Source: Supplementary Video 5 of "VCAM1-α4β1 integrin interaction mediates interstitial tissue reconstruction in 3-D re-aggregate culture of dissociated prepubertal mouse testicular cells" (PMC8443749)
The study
The authors dissociate testes of prepubertal mice, culture the cells so that they can re-aggregate, and test what integrins and the adhesion molecule VCAM1 do in the behaviour of interstitial cells, namely Leydig cells and CD34+ mesenchymal cells.

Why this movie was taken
It is the integrin-antibody condition of a live imaging series that also includes control-antibody and VCAM1-antibody conditions. Sorted Leydig cells (green, EGFP from Ad4BP-BAC-EGFP mice, mostly adult type) and sorted CD34+ cells (no GFP, seen only in bright field) were each treated with a mixture of function-blocking antibodies against α4, α9 and β1 integrins, then mixed on collagen-coated glass. Single panel: GFP merged with bright field, one confocal slice, ×10 objective, 34 °C. The methods give 15-min intervals; the printed clock runs from 0 to about 24 h. Scale bar 105 µm.

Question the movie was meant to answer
With these integrins blocked, how do the CD34+ cells and Leydig cells behave towards each other and on the dish over a day?

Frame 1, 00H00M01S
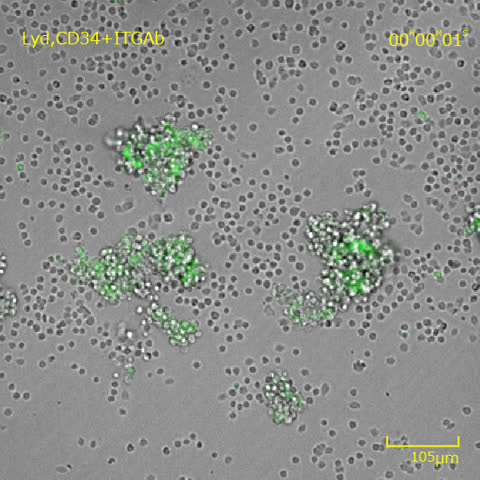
In the testis, androgen-producing Leydig cells share the interstitium between the seminiferous tubules with CD34+ mesenchymal cells. Here only these two populations are mixed. Leydig cells report Ad4BP (SF-1) regulatory activity through EGFP, while CD34+ cells carry no label. In other work adult Leydig and CD34+ cells both express α4, α9 and β1 integrins and VCAM1, and blocking α4, β1 or VCAM1 stops purified CD34+ cells from re-aggregating (PMC9455925); β1 also pairs with other α subunits to grip collagen. The antibody mixture could therefore weaken both cell-to-cell contact and the traction cells need to spread and crawl.

At the start the cells have hardly engaged the substrate: roughly 750 mostly GFP-negative cells, probably largely CD34+, lie as separate round bodies about 10 µm across, with almost no protrusions. The control-antibody movie starts with far more of these cells already in small groups, so lost CD34+ cell-to-cell sticking may show from the first frame, though seeding density differs. The GFP-positive Leydig cells are nearly all in ragged, uncompacted clumps, the larger ones about 150-200 µm across. Control co-cultures and Leydig cells alone start with similar clumps, so these probably reflect Leydig cells sticking together or incomplete dispersal rather than cross-linking by the integrin antibodies. GFP-negative areas within them may include CD34+ cells, but dim or out-of-focus Leydig cells would look similar in one confocal slice.

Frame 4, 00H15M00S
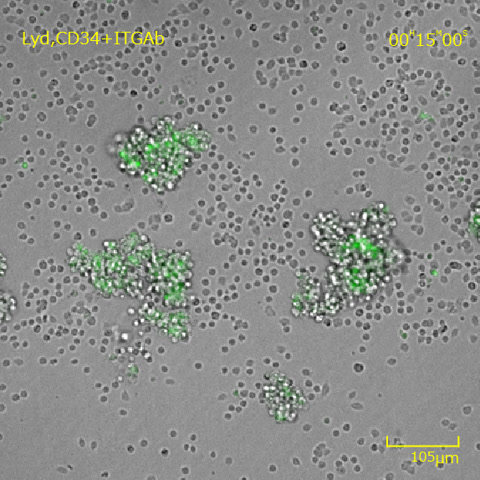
Within the first 15 minutes the Leydig-rich clumps rearrange as loosely anchored but coherent bodies. The arm of the largest clump draws in by roughly 20 µm, while a lobe of the neighbouring aggregate swings toward the small clump beside it, nearly closing the gap. Because these parts move in different directions while many nearby single cells stay put, stage drift cannot explain it. Cell-cell adhesion and cortical tension probably pull the clumps inward, though settling or fluid movement could also swing weakly attached pieces. Their cohesion suggests that contacts not blocked by the antibodies, perhaps cadherins, hold them together.

The GFP-negative single cells, probably mostly CD34+, shift by up to about a cell diameter, and a few look more angular, but they stay largely rounded without long protrusions. They have not visibly gathered onto the clumps. That fits weakened β1-dependent grip, but 15 minutes is also early for spreading, so this does not yet show an antibody effect.

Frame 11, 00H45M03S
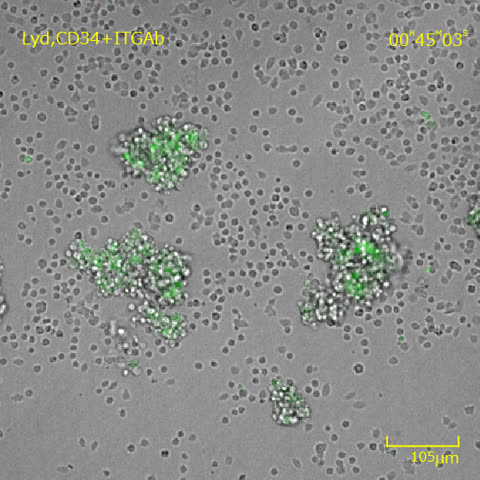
The Leydig-rich clumps continue to draw in slowly while most single cells stay unspread. The side lobe of the largest clump moves another 10 µm or so toward its parent, the upper clump's projecting arm becomes blunter, and the small isolated clump turns and ends up narrower. Cortical tension and remaining cell-cell adhesion could produce this, although the isolated clump's turning suggests it is poorly anchored and may partly be settling or moved by fluid. Near contact between the neighbouring aggregate and the small clump beside it has not become a clear merger.

Among the GFP-negative cells, probably mostly CD34+, a minority now look triangular or elongated, and one spindle, possibly two cells joined, reaches about 30 µm. Some cells can therefore still grip and deform, perhaps through incompletely blocked β1 or αv integrins binding serum proteins. The others shift by only about a cell diameter without converging on the clumps, so no recruitment by Leydig cells is visible yet.

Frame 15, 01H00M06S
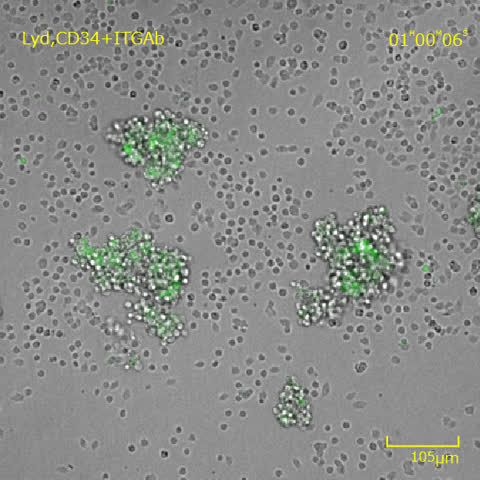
The Leydig-rich clumps stay coherent but behave as weakly anchored bodies that pivot and flex while drawing in only slightly. The side lobe of the largest clump swings back outward by about 10 µm, leaving a narrower-looking bridge to its parent. The upper clump's arm projects again, while a notch deepens between its lower lobes. The isolated clump turns once more. Individual projections therefore come and go, yet the neighbouring aggregate and the largest clump each still cover a few per cent less area than 15 minutes before, so slow contraction may continue beneath the flexing. Weak grip on the collagen would allow such motion, with fluid movement, settling or cell pulling as possible drivers; some of the arm's return may be a focus change.

The GFP-negative cells, probably mostly CD34+, remain mostly round in outline, but a growing minority has paled and flattened onto the collagen. The existing spindles persist, so some cells hold grip, and there is no convergence on the clumps. A small GFP-positive pair away from the clumps moves about 15 µm and turns, as loosely attached cells might.

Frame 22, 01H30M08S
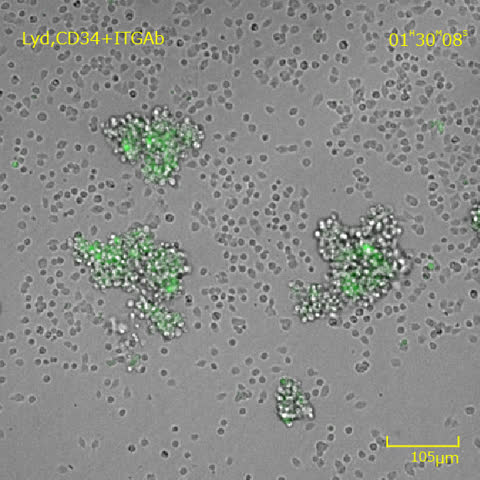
The Leydig-rich clumps keep their cell-cell cohesion but still do not round up, as aggregates do when adhesion and cortical tension minimise their free surface. In the largest clump, the two upper lobes separate, widening the cleft between them by roughly 10-15 µm, while its side lobe stays attached by a loose bridge. The isolated clump turns again without leaving its spot. Lobes moving apart point to slack internal contacts or independent pulling by the lobes, although tilting of a weakly anchored clump would look similar in one plane. The neighbouring aggregate and the small clump below it now appear linked by cells across their former gap, suggesting new contact but not yet fusion.

The GFP-negative cells, probably mostly CD34+, remain largely round and shift locally; the earlier spindle persists, but few others spread and none visibly stream toward the clumps. Isolated GFP-positive cells wander about 10-20 µm without joining a clump, so Leydig cells outside the clumps are not being gathered either.

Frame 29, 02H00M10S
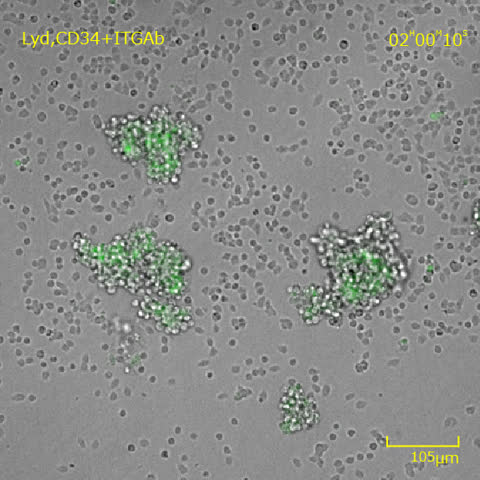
The Leydig-rich clumps remain flexible bodies with shifting outlines, but a slow net tightening now runs beneath the flexing: each of the three larger clumps covers about 5% less area than an hour ago. In the largest, the two upper lobes draw back by roughly 10-15 µm, making the cleft shallower, while the loosely bridged side lobe stays attached. The parting of these lobes was therefore not the start of fragmentation. Residual cell-cell adhesion and contractility could pull them in, but tilting of a poorly anchored clump remains possible. The small clump below the neighbouring aggregate swings about 10 µm and lies more closely along its underside, strengthening the case for contact, yet a narrow cleft and distinct cells show that they have not fused.

The GFP-negative cells, probably mostly CD34+, are settling onto the collagen: many have paled and flattened, with footprints about 15% larger than at the start, though few elongate. None visibly stream toward the clumps. The small GFP-positive group away from the clumps moves about 15 µm without joining one. The control-antibody cells also flatten without wide gathering by two hours, so this alone does not reveal lost integrin traction.

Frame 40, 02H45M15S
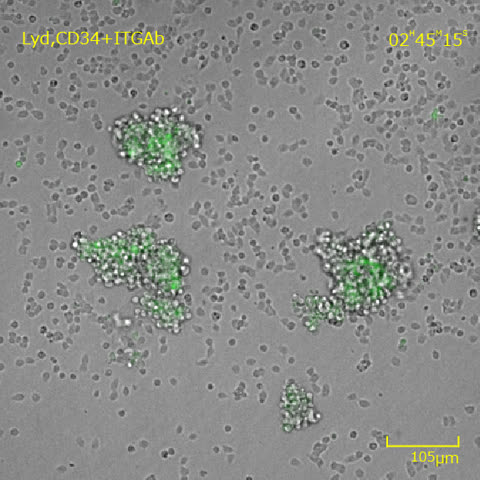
The Leydig-rich clumps now show clearer net tightening. The upper clump draws in its side arm by roughly 10 µm and fills part of the notch beside its lower lobe, giving a rounder outline. In the largest clump, the taller upper lobe also shortens by about 10 µm. Residual cell-cell adhesion and cortical tension probably drive this, although tilting could contribute and earlier retractions reversed. Individual round cells are still distinct, so the clumps are not tightly compacted. The small clump beneath the neighbouring aggregate now abuts it more broadly at one end, while a cleft persists elsewhere.

Most GFP-negative cells, probably mostly CD34+, have by now flattened from dark round bodies into paler, slightly broader ones, so they do adhere to the collagen, but they stay short and compact in outline. Only a minority elongate and none visibly converge on the clumps. Instead neighbours touch more: about 40% of the cells lie within 11 µm of another, up from 30% at the start. Control-antibody cells flatten to a similar degree over the same time, so simple attachment seems largely spared, through incomplete blockade or other receptors.

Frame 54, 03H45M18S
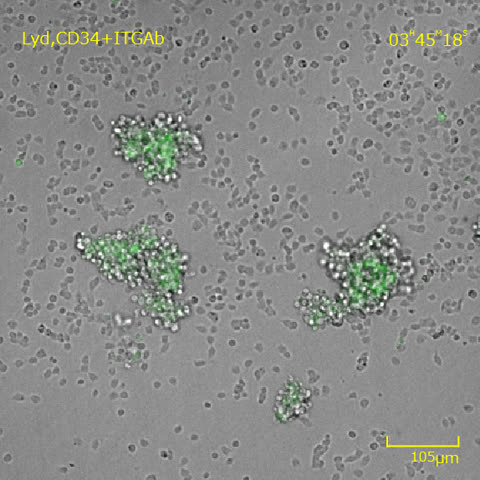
The smaller Leydig-rich clumps now tighten most clearly. The isolated clump changes over successive frames from a ragged wedge to a more compact body, roughly 5-10 µm shorter and narrower, while shifting about 10 µm. The small clump beneath the neighbouring aggregate loses much of the remaining cleft, so their contact is broadening, although their combined outline is still bent. Residual cell-cell adhesion, perhaps cadherin-based, and cortical tension probably drive this, though tilting could also shrink a clump's profile. The largest clump draws its shorter upper lobe in by about 10 µm without closing the cleft. In the upper clump the notch beneath the side arm reopens, so its earlier rounding was at least partly reversible.

The GFP-negative cells, probably mostly CD34+, include more angular, flattened-looking cells and short chains, suggesting modest residual grip and contact among themselves. Most still only jostle locally and none stream toward the clumps, so close contacts mature without long-range gathering.

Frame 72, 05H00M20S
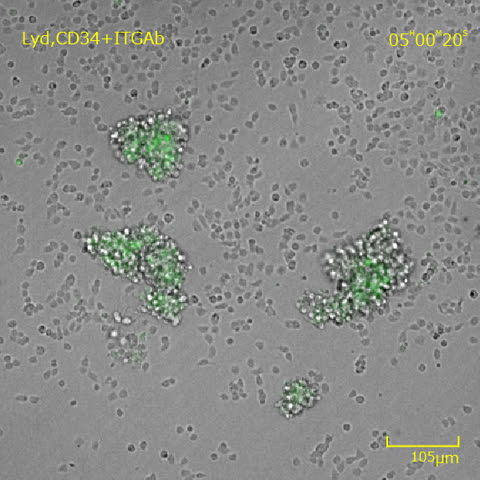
Residual cell-cell adhesion and cortical tension probably now drive slow rounding of the Leydig-rich clumps, because projections shorten together in several of them. The upper clump draws in its side arm by nearly 20 µm over successive frames, making this its most convincing retraction so far, although a seam still divides its lobes. The neighbouring aggregate pulls in its pointed tip by about 10 µm, and the small clump beneath it becomes more compact, still set apart by a constriction. The isolated clump changes from an elongated to a nearly round profile, though turning could contribute. The largest clump fills much of its upper cleft and broadens the bridge to its side lobe, yet its tall lobe still projects. Cells stay individually distinct, so tight compaction has not followed.

The GFP-negative cells, probably mostly CD34+, are mostly flattened but short. Roughly one in six is now clearly elongated, including one spindle of about 30 µm. Most have also slowed, shifting only about 3 µm in two hours, and recruitment from outside the clumps remains absent.

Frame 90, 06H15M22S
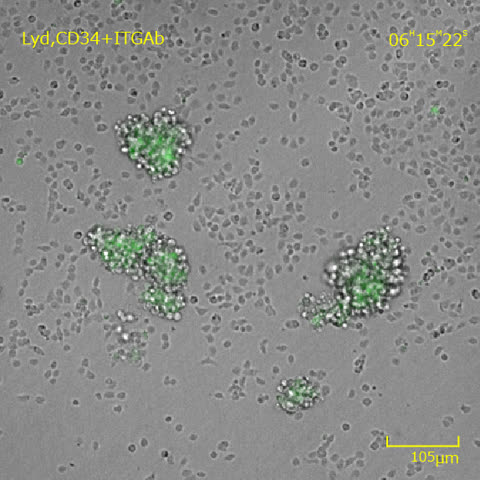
Residual cell-cell adhesion and cortical tension probably carry the Leydig-rich clumps from drawing in projections to merging their lobes. In the upper clump, the seam between the two lobes fades over successive frames and the outer flank draws in by about 10 µm, leaving one rounded body. The largest clump lowers its tall lobe by roughly 10-15 µm and rounds its main mass, mostly late in the interval, while its side lobe becomes thinner and more ragged. Side-lobe cells may be moving into the parent, though focus or tilt could also hide them. Fusion remains uneven: the neighbouring aggregate keeps its internal cleft, and the small clump beneath it stays set apart by a constriction. Surface cells remain distinctly round.

Among the GFP-negative cells, probably mostly CD34+, more now look angular or spindle-shaped, but the 30 µm spindle has shortened, so their grip seems weak and reversible. None visibly stream toward the clumps, so tightening still involves cells already in contact.

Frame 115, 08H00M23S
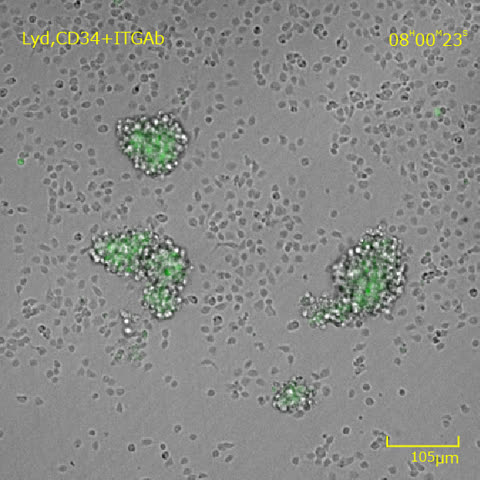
Residual cell-cell adhesion and cortical tension probably continue rounding each Leydig-rich lobe, but do not yet fuse all of them. The upper clump fills its top notch and draws in its outer flank by about 5-10 µm, so its earlier lobe merger has held. The largest clump's two upper lobes blend into one oval body. Its side lobe looks denser again and stays joined by a broad bridge, so the earlier thinning was probably focus or tilt rather than cells moving into the parent. The neighbouring aggregate shortens its pointed tip by about 10 µm, and the small clump beneath it pivots and rounds from a wedge into a ball, yet the constriction between them persists. Rounding within lobes is thus outpacing fusion between them.

Among the GFP-negative cells, probably mostly CD34+, a few spindles of about 30 µm appear, showing some remaining grip, but most stay compact and none visibly stream toward the clumps.

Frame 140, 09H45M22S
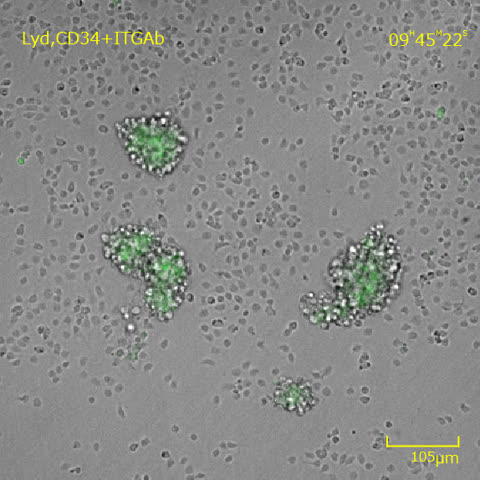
Residual cell-cell adhesion and cortical tension now probably start drawing neighbouring lobes together, so fusion between lobes is beginning to catch up with rounding within them. The neighbouring aggregate pulls in its pointed tip steadily, by nearly 20 µm, and becomes blunt. Late in the interval, the small clump beneath it settles against the middle lobe and their long-lasting constriction becomes shallower, though the combined body stays bent and tilting could contribute.

Tightening is not uniform. The upper clump draws in its lower flank by roughly 5-10 µm but leaves a corner of cells projecting, so it is more angular than before. The largest clump narrows at its upper end and keeps its bridged side lobe, making the oval shape noted earlier incomplete or transient. Round surface cells remain distinct, consistent with weak compaction.

The GFP-negative cells, probably mostly CD34+, still jostle locally and form only short-lived spindles. None visibly stream toward the Leydig-rich clumps, so nearly ten hours of remodelling has involved mainly cells already in contact.

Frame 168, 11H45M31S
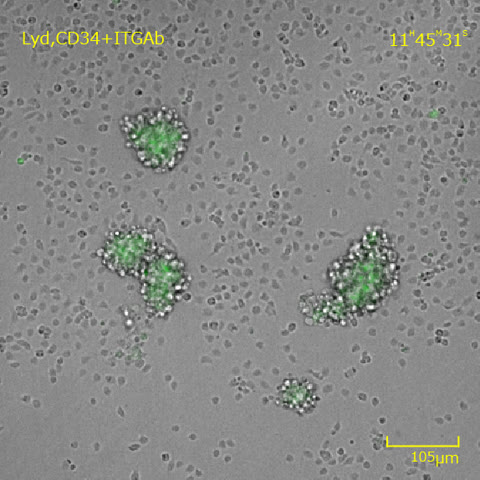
Residual cell-cell adhesion and cortical tension probably now fuse the small clump with the middle lobe of the neighbouring aggregate. Their constriction fills over the first hour and stays closed, and the two GFP-positive cores become one continuous oval, completing the merger that began as shallow contact. The aggregate's other lobe instead rounds into a ball and keeps a marked cleft from the fused body, so each mass reduces its own surface faster than they join.

GFP now looks more concentrated in the clump interiors, inside a rim of round, GFP-poor cells, most clearly in the upper clump. This could reflect Leydig cells sorting inward from CD34+ or weakly adhesive cells, but rim cells outside the confocal slice would look similar. Leydig cells cultured alone in the same series also form GFP-poor rims, so CD34+ cells need not explain it. The upper clump still keeps a corner, and the largest clump barely changes, retaining its bridged side lobe.

At the aggregate's cleft, two neighbouring GFP-negative cells elongate from about 10 h and reach the rim by about 11 h; one had lain roughly a cell diameter away. This is a short-range approach, and there is no wider recruitment. Elsewhere the GFP-negative cells, probably mostly CD34+, stay flat and compact, and some of their earlier pairs and chains have come apart.

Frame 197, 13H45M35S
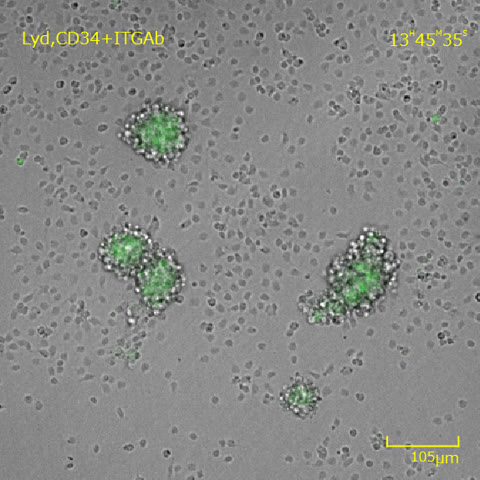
Residual cell-cell adhesion and cortical tension probably keep rounding the already joined masses. The fused body in the neighbouring aggregate shortens by roughly 5-10 µm, changing from an irregular oval to nearly a ball, so its merger has held. Its partner lobe also becomes smoother and rounder. Yet the cleft between them persists, with GFP-poor cells between the two GFP-rich cores. Those cells may separate the Leydig cores and slow fusion; cells lying above or below the slice could give the same appearance.

The upper clump shifts by about 10 µm, and its broad corner becomes a tapered tip. Turning of a weakly anchored body probably contributes, since the projection moves around the flank rather than disappearing. The largest clump keeps its bridged side lobe, so rounding remains uneven.

The elongated cell beside the aggregate's cleft shortens but stays there, suggesting lasting contact without active spreading. Other GFP-negative cells, probably mostly CD34+, only jostle locally, with no visible recruitment to the Leydig-rich clumps.

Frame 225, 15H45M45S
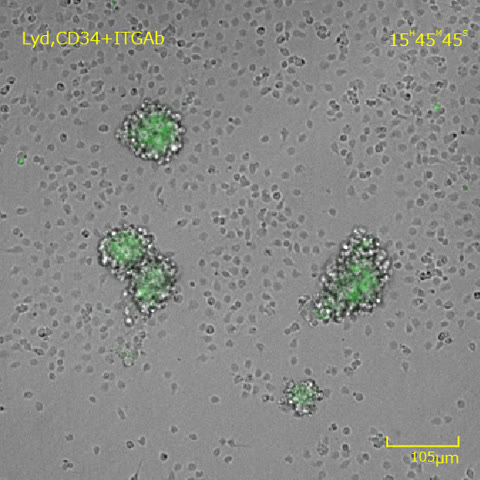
Residual cell-cell adhesion now incorporates one cell that was already in contact: the elongated GFP-negative cell beside the aggregate's cleft curls onto the rounded lobe and is lost among its rim cells by about 15 hours. This is the clearest uptake so far, but it is attachment at close range rather than long-distance recruitment.

The Leydig-rich masses keep flexing. The fused body swings about 10 µm beneath its partner, passing through a pointed oval, and its lower flank now abuts the small group of cells below it; the cleft between the lobes persists. The largest clump's main mass shifts roughly 10 µm toward its nearly stationary side lobe, mostly late, shortening the bridge. The upper clump's tapered tip becomes blunter. Contact tension could drive these movements, although rocking of weakly anchored bodies remains possible.

Among the scattered GFP-negative cells, probably mostly CD34+, a few now extend thin processes of 20-30 µm, so some grip survives or is returning, but most stay compact.

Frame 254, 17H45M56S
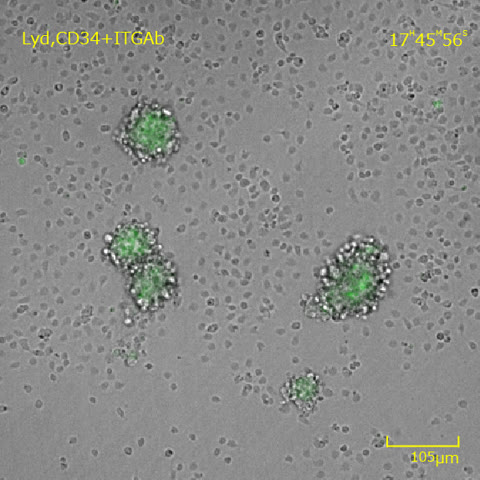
Residual cell-cell adhesion and cortical tension probably now absorb the largest clump's long-lasting projections into a broad oval. Its upper end stays tapered until about 16.5 h, then the flanks fill out and the tip draws in by roughly 10 µm within the next hour. The side lobe loses its separate GFP-positive core and becomes a ragged shoulder, suggesting that its Leydig cells are joining the main mass, although tilting could contribute. Round GFP-poor cells still rim the core.

In the neighbouring aggregate, the fused body shortens by about 10 µm into a rounder form while its partner swings about 10 µm. Their cleft persists, so rounding still outpaces fusion there. The isolated clump shifts roughly 10 µm, leaving GFP-poor cells loosely attached along its trailing side.

The thin processes seen earlier on scattered GFP-negative cells, probably CD34+, have mostly disappeared, so returning grip looks less likely. Most of these cells stay compact, with no visible streaming toward the clumps.

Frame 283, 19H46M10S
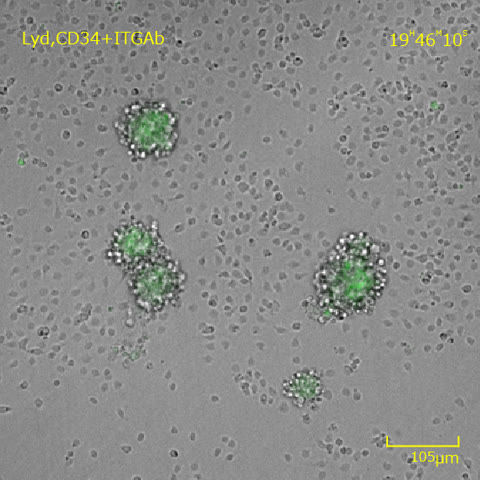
Residual cell-cell adhesion and cortical tension probably keep tightening the Leydig-rich clumps, but without completing fusion. The upper clump draws in its lower flank by roughly 5-10 µm, and the isolated clump gathers most of the loose GFP-poor cells on its trailing side into a more compact rim.

The largest clump loses its broad oval form: its far flank draws in by about 10 µm, leaving a dense GFP-rich core with a GFP-poor cap above it, and a small separate GFP spot persists in the shoulder. My earlier suggestion that the side lobe's Leydig cells were joining the main mass is therefore weakened; tilting could have hidden them. In the neighbouring aggregate, both lobes shift about 5-10 µm the same way, as a weakly anchored pair might, while GFP-poor cells still separate their cores.

Scattered GFP-negative cells, probably mostly CD34+, form a few short spindles but still do not stream toward the clumps.

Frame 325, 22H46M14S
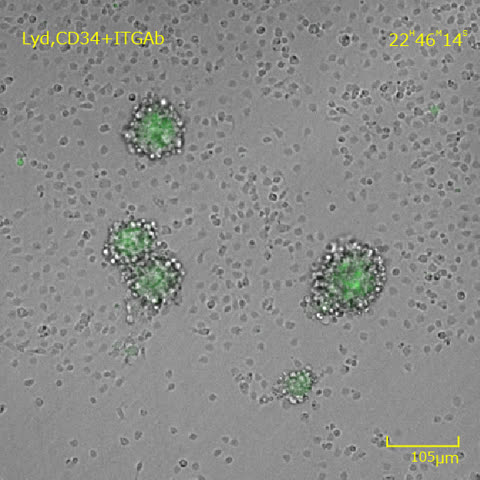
Residual cell-cell adhesion and cortical tension probably round the largest Leydig-rich clump again, but in an abrupt, reversible way. Its GFP-poor cap first narrows into a pointed tip, which persists until about 21.3 h. The tip then draws in within roughly half an hour, and the broad, nearly round outline holds for the next hour. The clump took a similar oval form at 17.8 h and lost it, so rocking of a weakly anchored body could contribute. The side lobe remains a ragged, GFP-poor shoulder and its separate GFP spot is fainter, which still does not prove that its Leydig cells joined the core.

In the neighbouring aggregate, a loose row of rim cells is drawn onto the upper lobe, but GFP-poor cells still separate the two cores. The upper and isolated clumps shift about 10 µm in opposite directions, consistent with weak anchorage. Scattered GFP-negative cells, probably mostly CD34+, stay compact; a few spindles come and go, with no streaming toward the clumps.

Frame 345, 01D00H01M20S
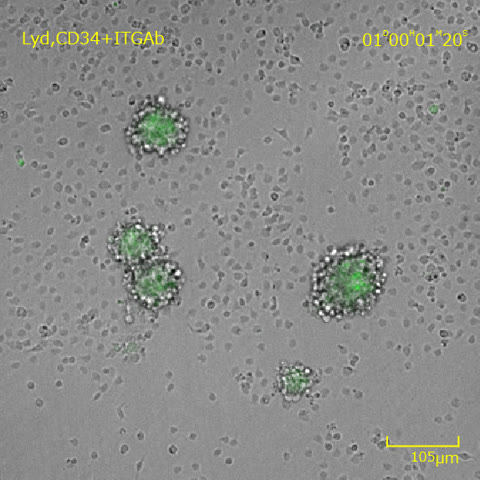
Residual cell-cell adhesion and cortical tension probably draw the largest Leydig-rich clump's shoulder closer to its main mass. Its upper edge lowers by roughly 10 µm, mostly by 23.5 h, and the shoulder becomes a blunt corner of a broad oval. The GFP-rich area now extends toward that corner, which supports the side lobe's Leydig cells joining the core, but this clump has reversed similar changes before and tilting remains possible. The neighbouring aggregate still keeps two GFP-rich cores divided by GFP-poor cells, so fusion there is incomplete after a day.

Among the scattered GFP-negative cells, probably mostly CD34+, one between the clumps spreads from about 23.3 h into a triangular cell with processes spanning about 30 µm, beside a new spindle. Some cells can therefore still grip and extend, through incomplete blockade or other integrins. Most remain flat, short and dispersed, and none visibly stream toward the clumps. Clump tightening occurs to a similar extent with control antibody, so it is not an integrin-antibody effect. The more telling contrast is that several control cells point long processes at a clump, which other work describes before CD34+ cells enter Leydig aggregates (PMC9455925); no such array appears here.

